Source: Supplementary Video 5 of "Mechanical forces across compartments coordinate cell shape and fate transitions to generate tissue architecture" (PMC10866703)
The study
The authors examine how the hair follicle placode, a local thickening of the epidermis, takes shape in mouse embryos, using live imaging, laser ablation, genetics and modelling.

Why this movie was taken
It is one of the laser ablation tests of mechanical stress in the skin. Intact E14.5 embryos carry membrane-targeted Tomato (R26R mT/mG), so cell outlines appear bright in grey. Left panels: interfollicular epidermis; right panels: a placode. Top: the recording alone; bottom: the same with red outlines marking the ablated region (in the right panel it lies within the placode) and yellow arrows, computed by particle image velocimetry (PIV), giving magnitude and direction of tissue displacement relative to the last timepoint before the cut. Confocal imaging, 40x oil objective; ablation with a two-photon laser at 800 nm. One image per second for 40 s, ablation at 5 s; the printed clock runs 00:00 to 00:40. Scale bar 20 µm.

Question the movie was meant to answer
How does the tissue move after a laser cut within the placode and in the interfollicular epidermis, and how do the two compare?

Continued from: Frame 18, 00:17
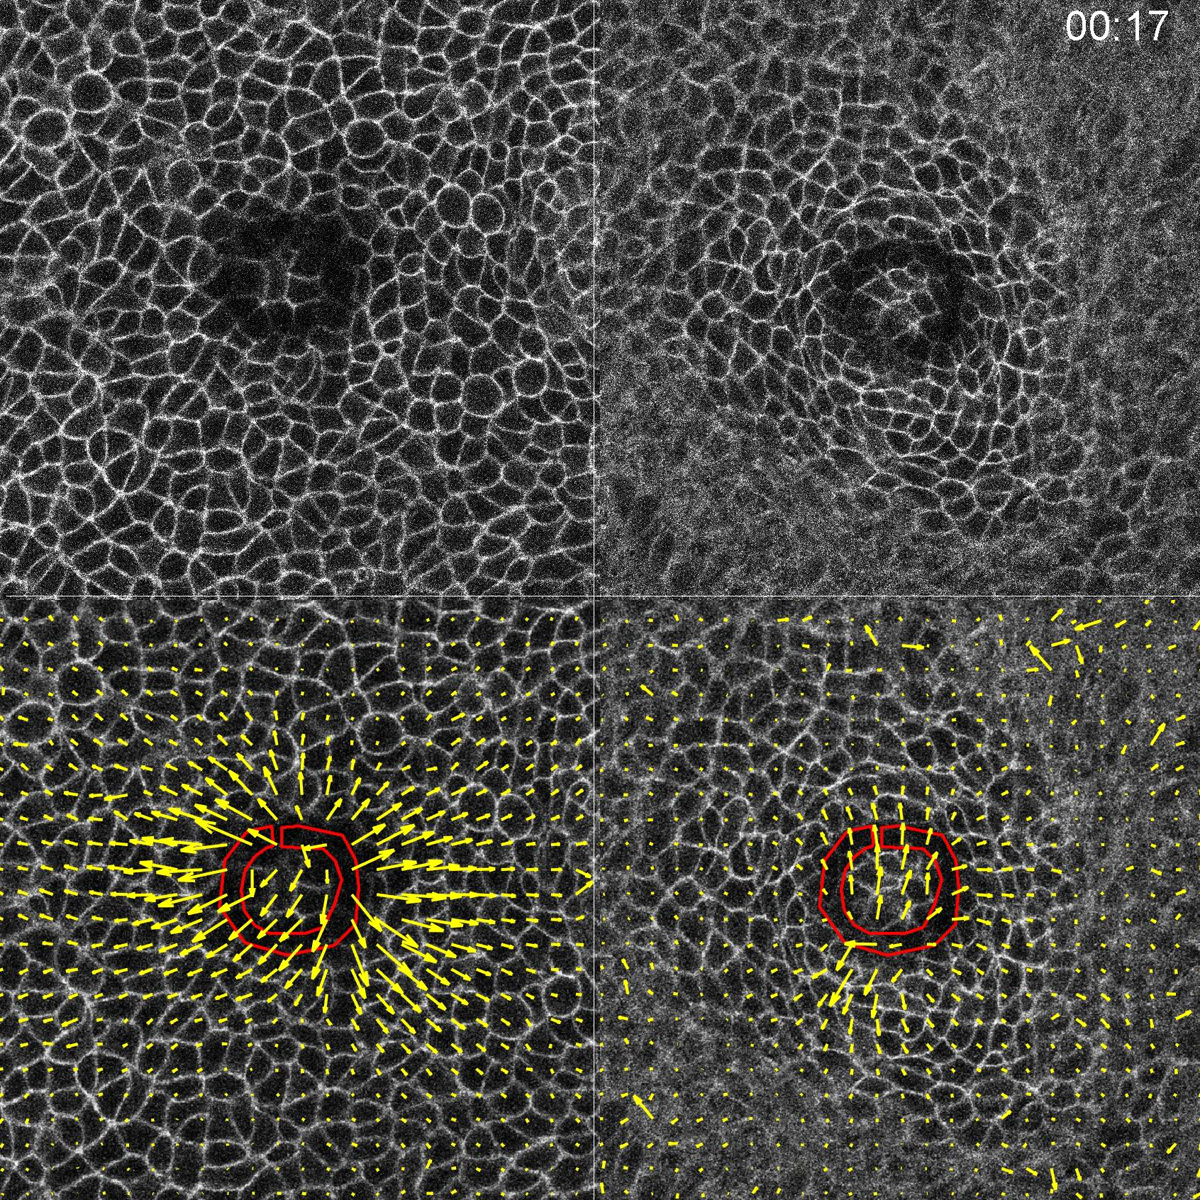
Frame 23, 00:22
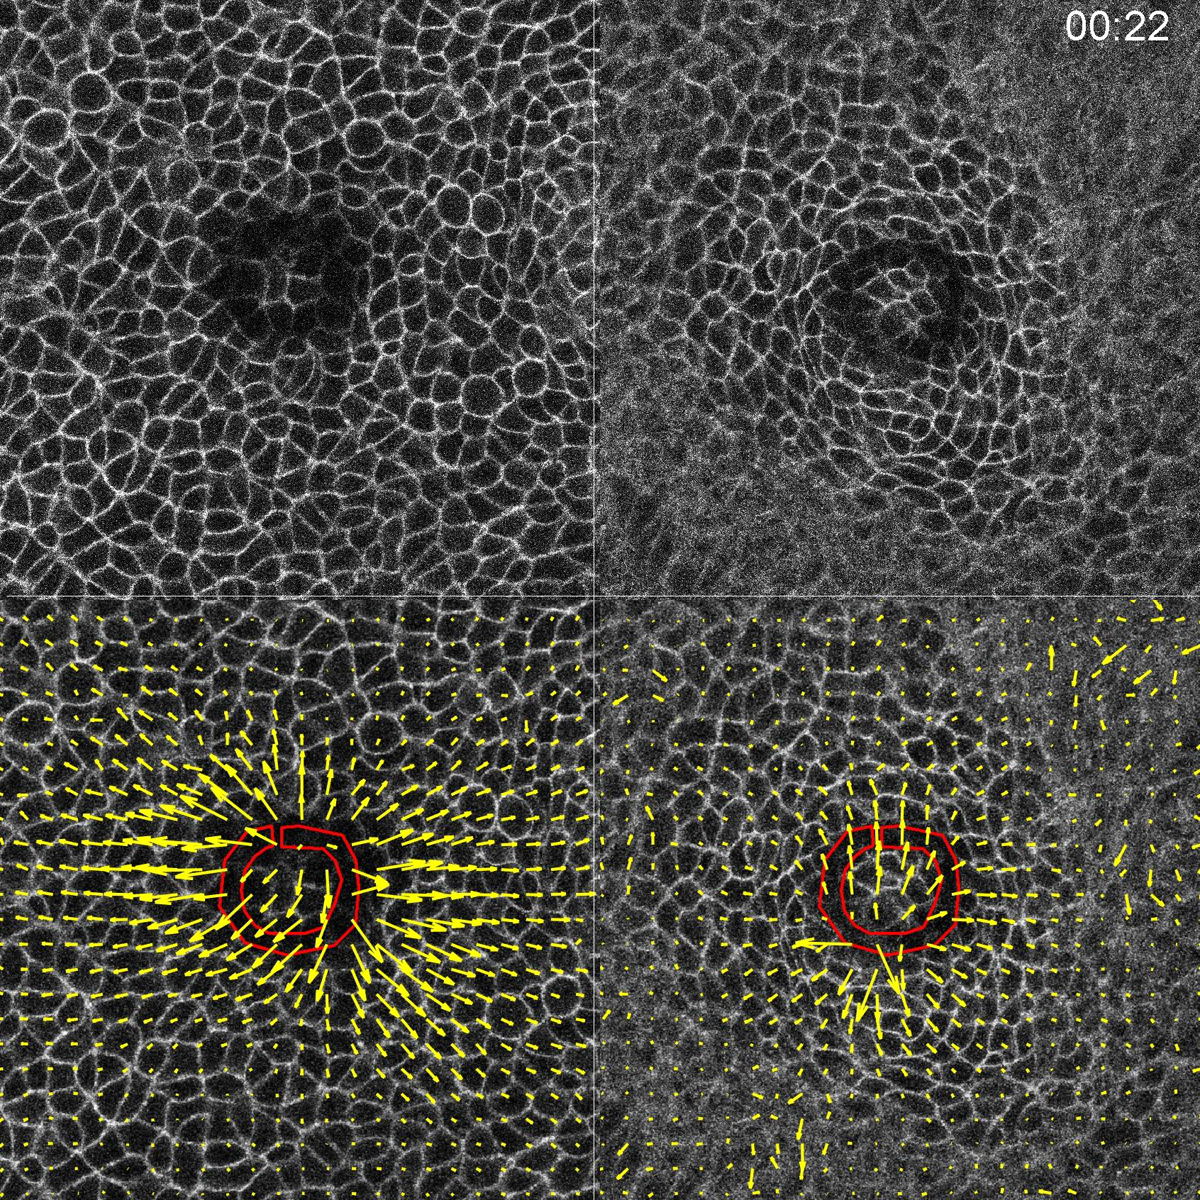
The interfollicular epidermis is yielding outward again all around its wound, by slightly under 0.1 µm in five seconds. Displacements above it and farther out on both sides are also longer, with the sideways ones now extending to the edges of the view. The released load is thus being shared across a wide, connected sheet, probably through slow viscous relaxation of cortices and basal attachments. Its island keeps its shift down and to the left, and nothing indicates closure. In fly embryonic epidermis, wound closure is followed over tens of minutes (PMC9616804), so its absence here is expected.

The placode is opening just as fast, also by slightly under 0.1 µm in these five seconds, and now stands at about 0.4 µm beside the cut. Cells below form a consistent outward fan, cells on both sides have joined in, and those above hold their upward shift. Drift cannot move opposite sides apart, so this supports residual tension in more than one direction. The two tissues differ in their first jump rather than in this slow creep. The scattered longest arrows at the lower cut edge appeared abruptly and are probably mistracking. The island is still carried upward without contracting symmetrically.

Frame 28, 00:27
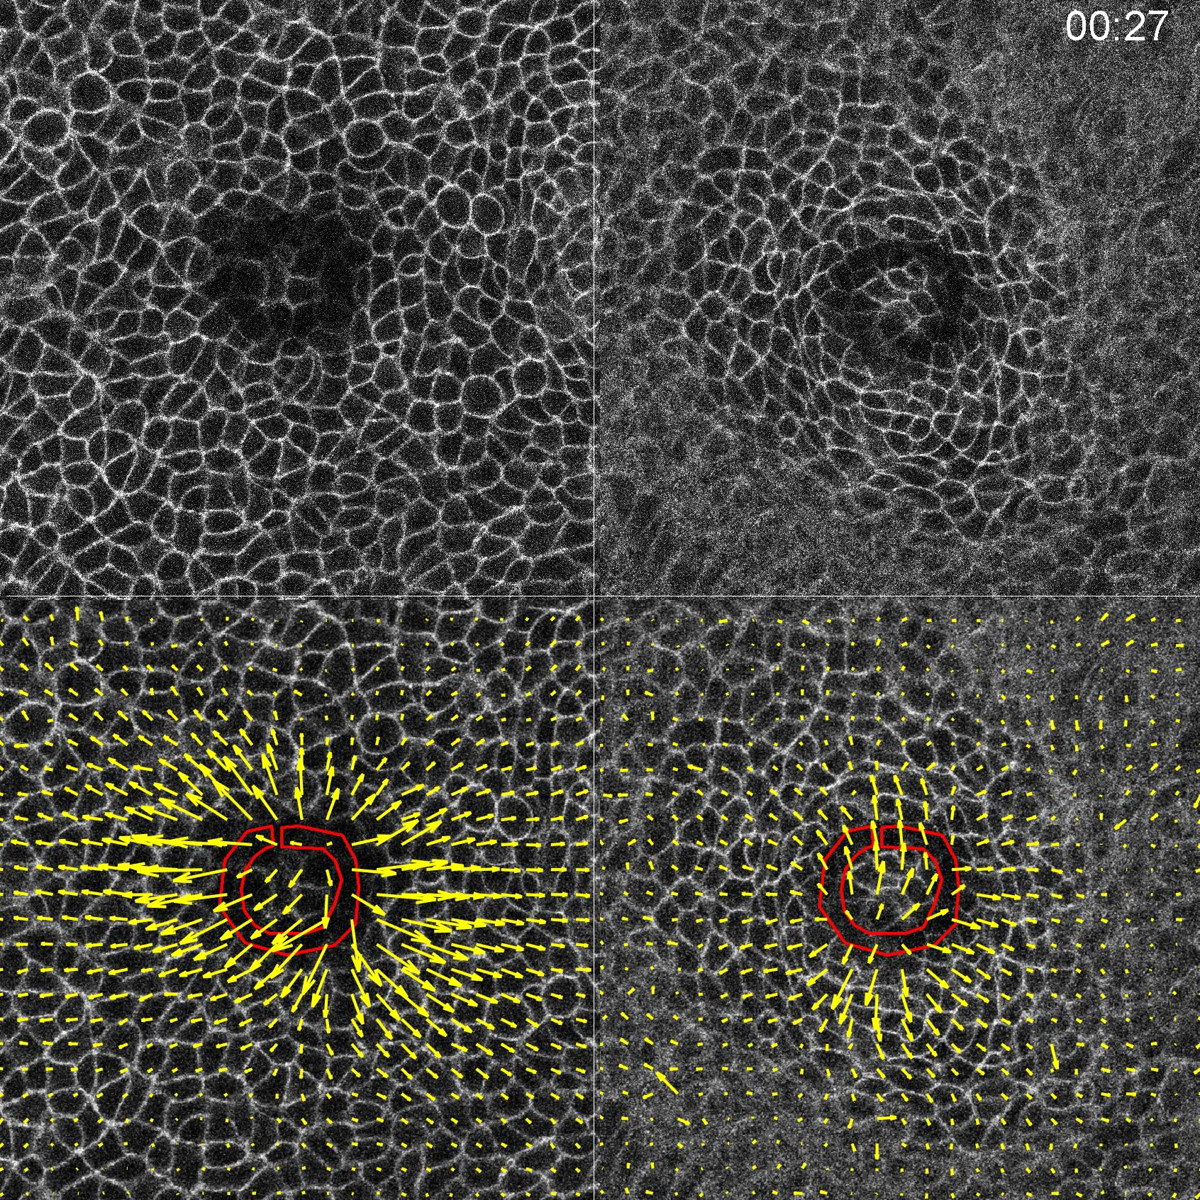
The interfollicular epidermis goes on creeping outward 22 seconds after the cut and has not reached a new force balance. Over these five seconds the cells around the wound moved about another 0.1 µm, bringing the displacement beside the cut past the first jump to about 0.9 µm, and the more distant sheet lengthened its displacements too. Slow yielding of cortices, junctions and basal attachments remains the likeliest reading, although swelling of laser-damaged cells in the ring could push the sheet in the same direction. There is neither elastic return nor closure.

The placode also keeps opening, by a little over 0.05 µm, to nearly 0.5 µm beside its cut. The longest arrows at its lower cut edge have gone, as expected of mistracking, leaving a smooth downward fan opposite the upward shift, plus outward movement on both sides. This strengthens the case for weak residual tension over net compression.

Each island stays shifted toward one side: upward in the placode, down and left in the interfollicular epidermis. In both, the island has moved farther than the neighbouring cells on that side, as if pulled by a connection that survives across the ring or beneath it. Such a connection would also limit recoil there.

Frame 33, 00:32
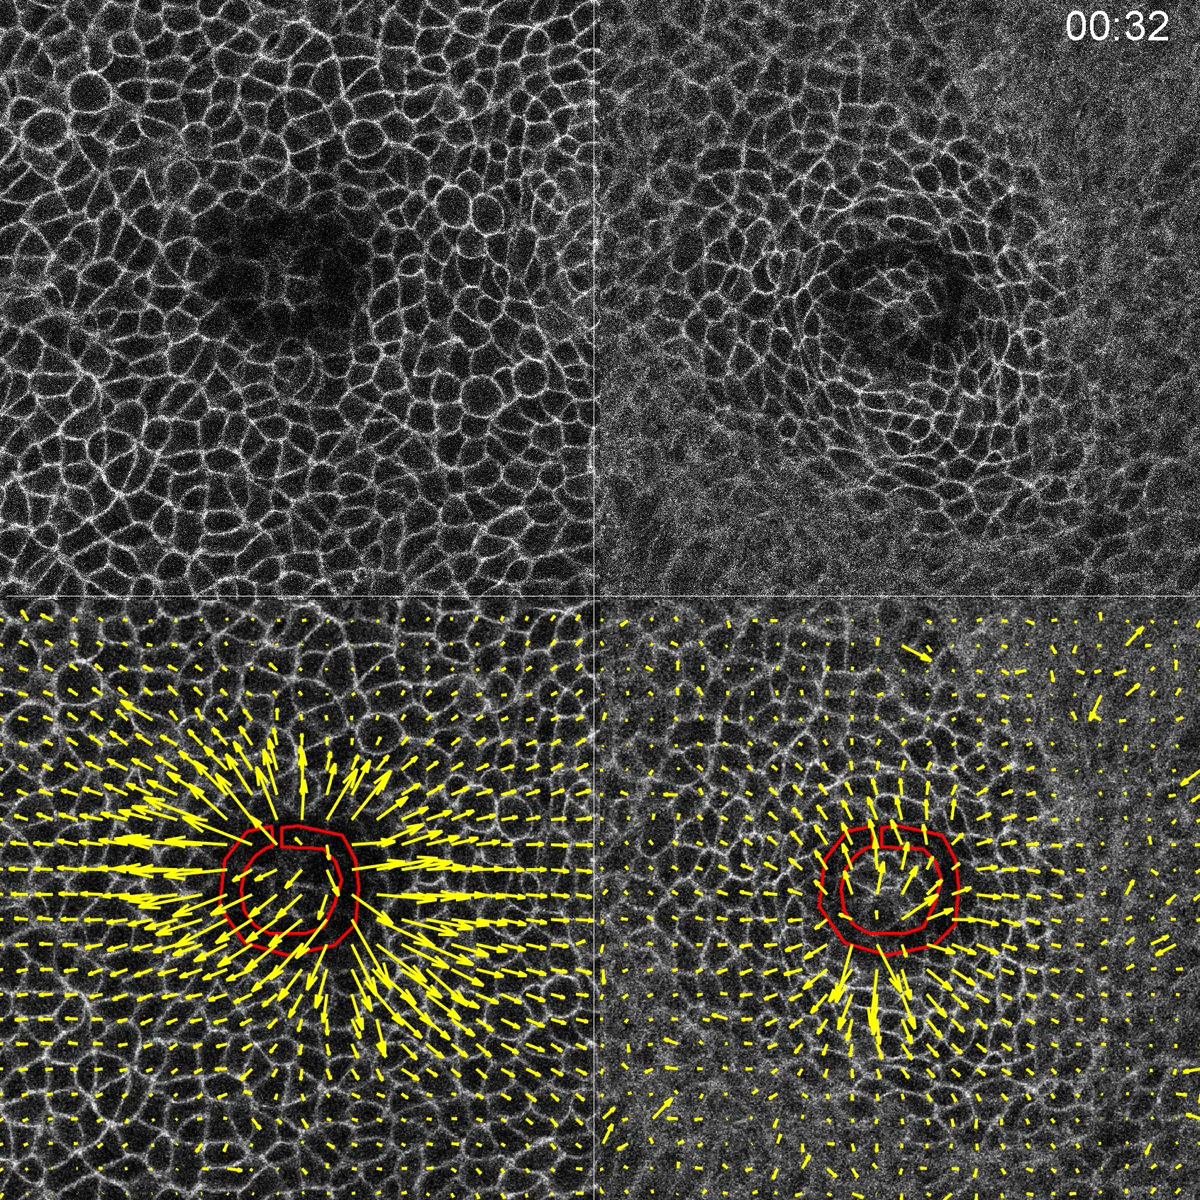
The interfollicular epidermis keeps yielding at the same slow pace. Cells around the wound have moved outward by a further 0.08 µm in five seconds, and displacement beside the cut is now about 1 µm. The gain is largest at the lower right and left of the wound and smallest directly below. A few arrows at the upper right lengthened abruptly in the last second and are not yet a sustained movement. Nearly half a minute after the cut, the sheet has therefore given back none of its slow displacement and shows no closure.

The placode is also still opening, and at about the same pace, by 0.07 µm in five seconds to roughly 0.55 µm beside its cut. Cells below fan downward, those above shift up, and those at the sides move outward. The slow creep in the two tissues is thus alike in speed, while the first jump was about three times larger in the interfollicular epidermis. A shared process, such as viscous yielding of similar cortices or of a common support, or swelling of damaged cells, could drive it. The missing fast jump still fits lower tension in the placode, and also greater stiffness, drag or surviving connections. Both islands keep their shifts, without symmetric contraction.

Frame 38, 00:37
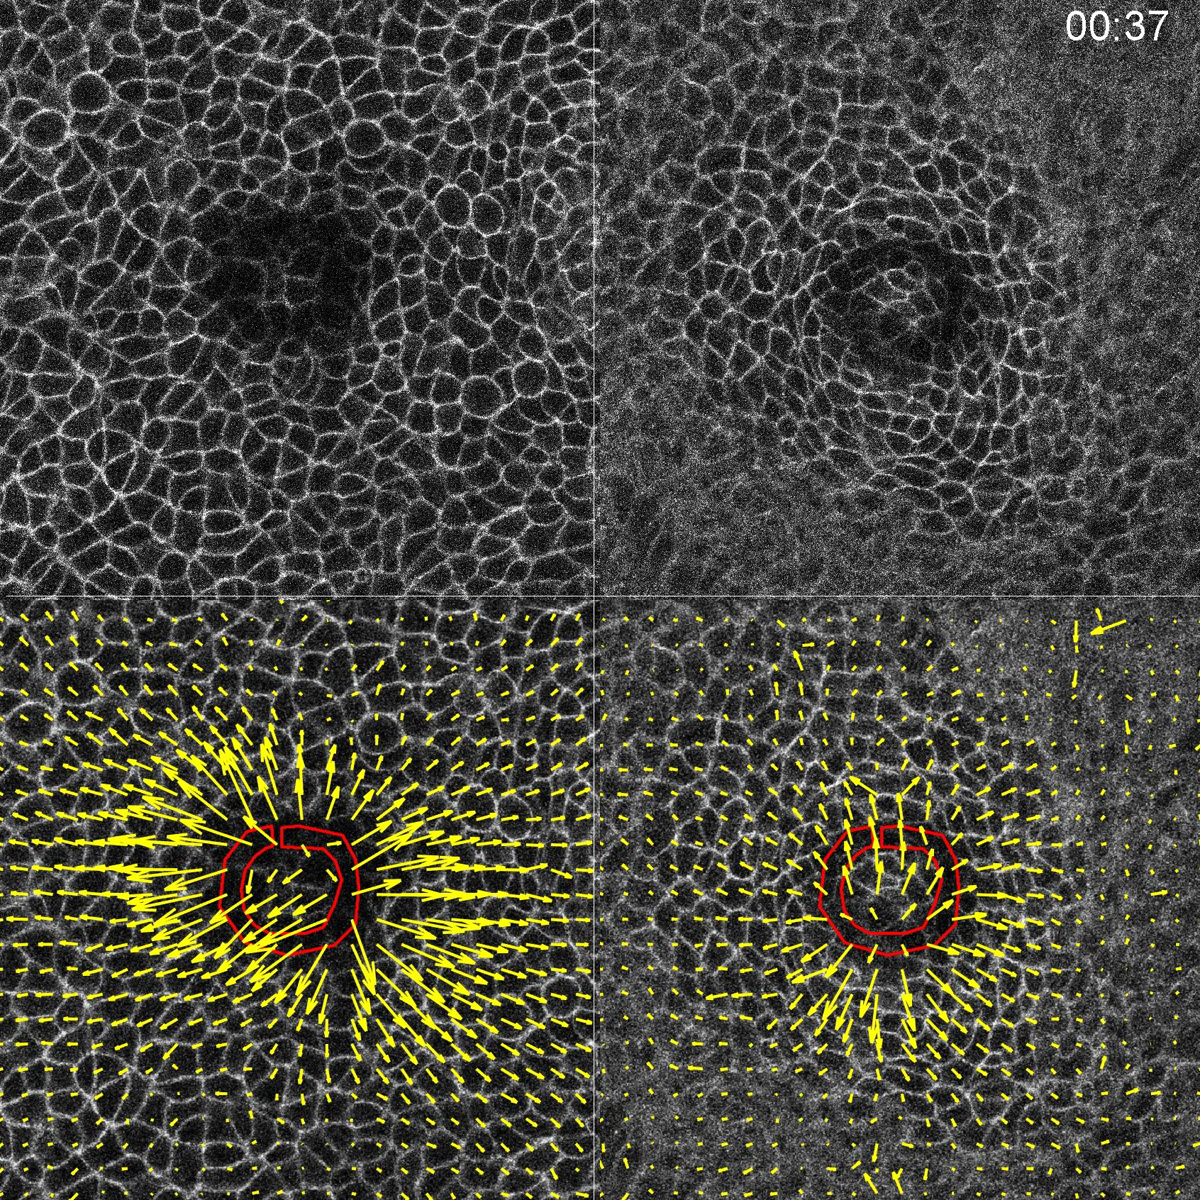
The interfollicular epidermis is still creeping outward 32 seconds after the cut. Cells around the wound moved another 0.07 µm in these five seconds, and displacement beside the cut is now about 1.1 µm. The abrupt lengthening of a few arrows at the upper right did not last and was tracking flicker, but the creep elsewhere is steady. The surrounding cells show no return, so on this timescale neither elastic rebound nor active contraction outweighs the outward movement.

The placode continues to open almost as fast, by about 0.06 µm, to about 0.6 µm beside its cut. Its lower fan is broader, and with the upward shift above and the outward shift at both sides the opening is now radial, though still largest below. That fits weak residual tension in more than one direction. The island remains shifted upward, farther than the cells above it, which again suggests a surviving connection rather than drift.

The interfollicular sheet remains farther displaced and over a wider area, but its lead is proportionally smaller than after the first jump: less than twofold, against about threefold. Lower releasable tension in the placode still fits the small jump, although greater stiffness or drag is not excluded.

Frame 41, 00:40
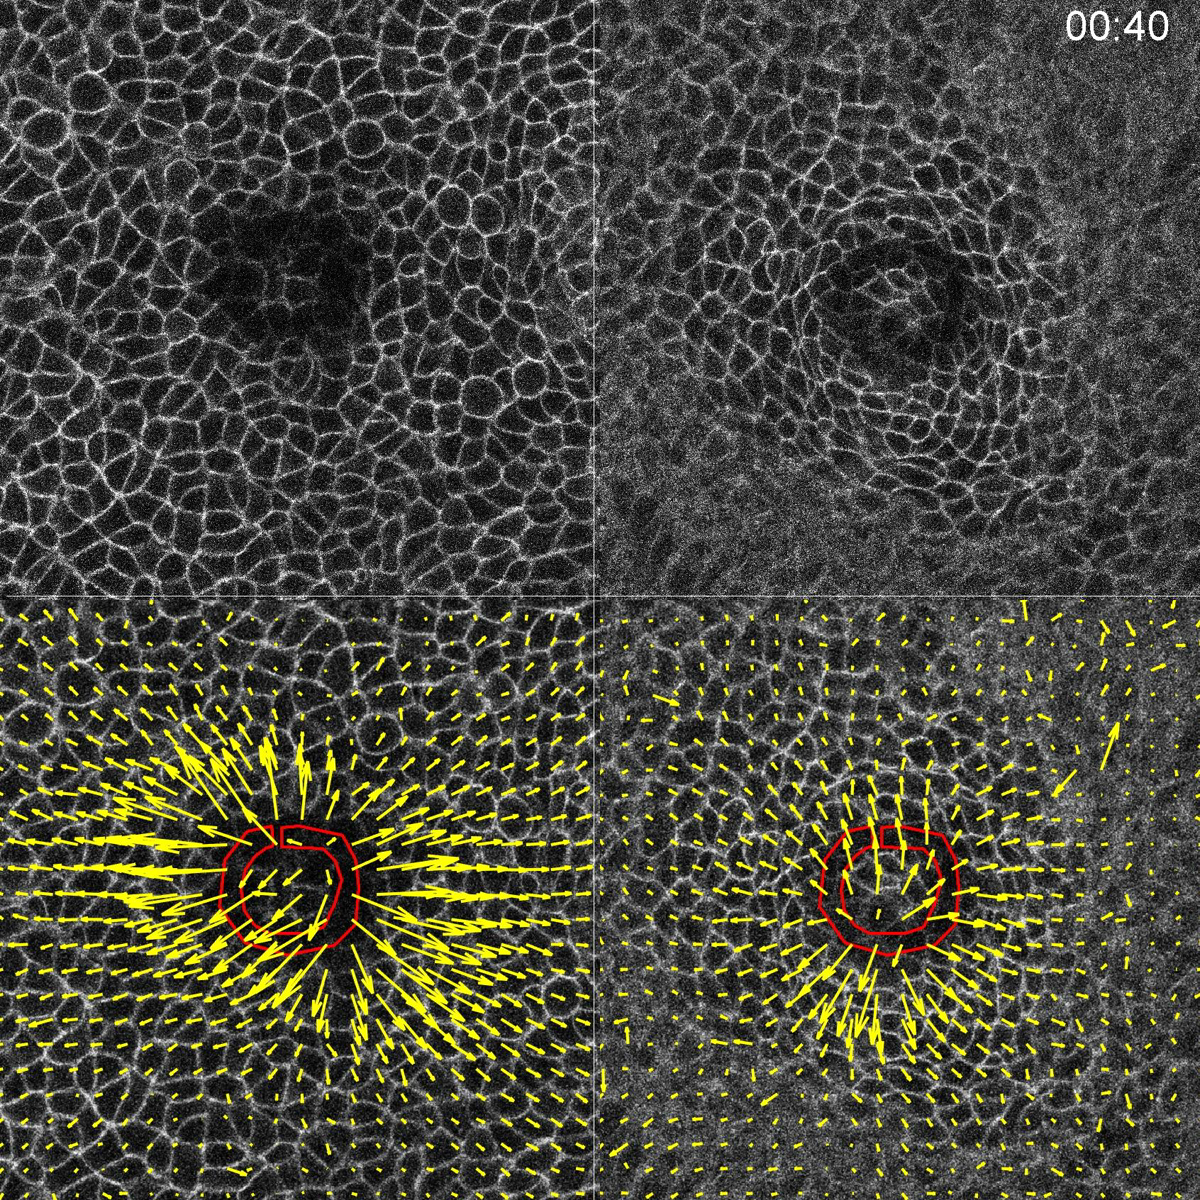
The interfollicular epidermis ends the recording still creeping outward, 35 seconds after the cut. Displacement beside the wound reaches about 1.2 µm, greatest to the sides and along the upper-left to lower-right diagonal and only about 0.2 µm directly below; another brief lengthening above it was flicker. The response therefore had three parts: a jump within one second, a small return and pause, then slow opening that had not levelled off. No closure is visible.

The placode is still opening at a similar pace and ends at about 0.7 µm, outward on every side and largest below the cut. Its interior is probably under weak tension, not net compression. Since the cut lay inside the placode, it says little about stress in the elongated cells ringing it.

Since about 00:12 both tissues have crept outward by nearly the same amount, a little under 0.5 µm, so their difference lies in the first jump. Lower tension in the placode is the simplest reading of that, but greater stiffness, drag or incomplete severing remains possible, and this is one cut per tissue. Outlines of the original ring cells are visible again around most of both cuts, least clearly at the placode's lower left and above the interfollicular island, so severing was probably incomplete.

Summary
The embryonic epidermis is a sheet whose cells pull on one another through junctions, balanced by neighbours and basal attachments. Before the cut (00:00–00:04), interfollicular epidermis and placode both stayed still. At 00:05 the interfollicular sheet recoiled within a second, by about 0.9 µm just outside the cut, releasing stored elastic tension; the placode jumped only about 0.3 µm, mostly below its cut. Both then slipped back slightly and paused. From about 00:12 to the end both opened slowly, by a little under 0.5 µm each and without levelling off, probably through viscous yielding of cortices and attachments. They ended at about 1.2 and 0.7 µm. Outlines of the original cells reappeared in much of both dark rings, so many ring cells were probably bleached rather than removed. Neither tissue closed its wound, as expected within seconds.

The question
Both tissues move away from the cut, but the interfollicular epidermis moves farther and over a wider area. The difference is made in the first second, when it jumps about three times as far; the later creep runs at nearly the same speed in both, so the ratio falls below two by 00:40. The movie answers the comparison of movement clearly for this pair of cuts. It answers the question of stress only partly. Both tissues appear to be under net tension, with less released at once in the placode, but recoil is not stress alone: in frog epithelium, cells with stronger medial actomyosin, in a stiffer tissue, recoiled less (PMC6424563). Higher stiffness, drag or incomplete severing in the placode cannot be excluded. Replicates are needed.

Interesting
First, the slow opening is alike in two tissues whose first jumps differ threefold. It may be viscous yielding of a shared support, or swelling of damaged ring cells, rather than a measure of each tissue's tension. I am fairly sure of the kinetics, not of the cause; larger cuts in a companion movie also keep opening for over 30 seconds. Recoil curves from many cuts, with and without myosin inhibition, and cuts that only bleach, would help.

Second, each isolated island shifted as a block, about 0.7 to 0.8 µm within the first second, upward in the placode and down and left in the interfollicular epidermis, toward a side where the surroundings recoiled little. Uncut connections probably held and pulled it there. The same unevenness could explain part of why the interfollicular wound opens farther sideways than vertically, instead of tension aligned with a body axis. The shifts are clear, the connections inferred. Imaging deeper planes of the cut, and perpendicular line cuts in embryos of known orientation, would test both.

Third, elongated cells encircle the placode before any cut. They could form a tensile ring that shields the interior, or simply be squeezed between two tissues. This cut lay inside, so it cannot tell. In the companion movie with the cut at the placode margin, tissue inside moves inward and tissue outside moves outward, which fits a margin under tension. Cuts across and along the ring, with myosin imaging, would show which cells carry it.

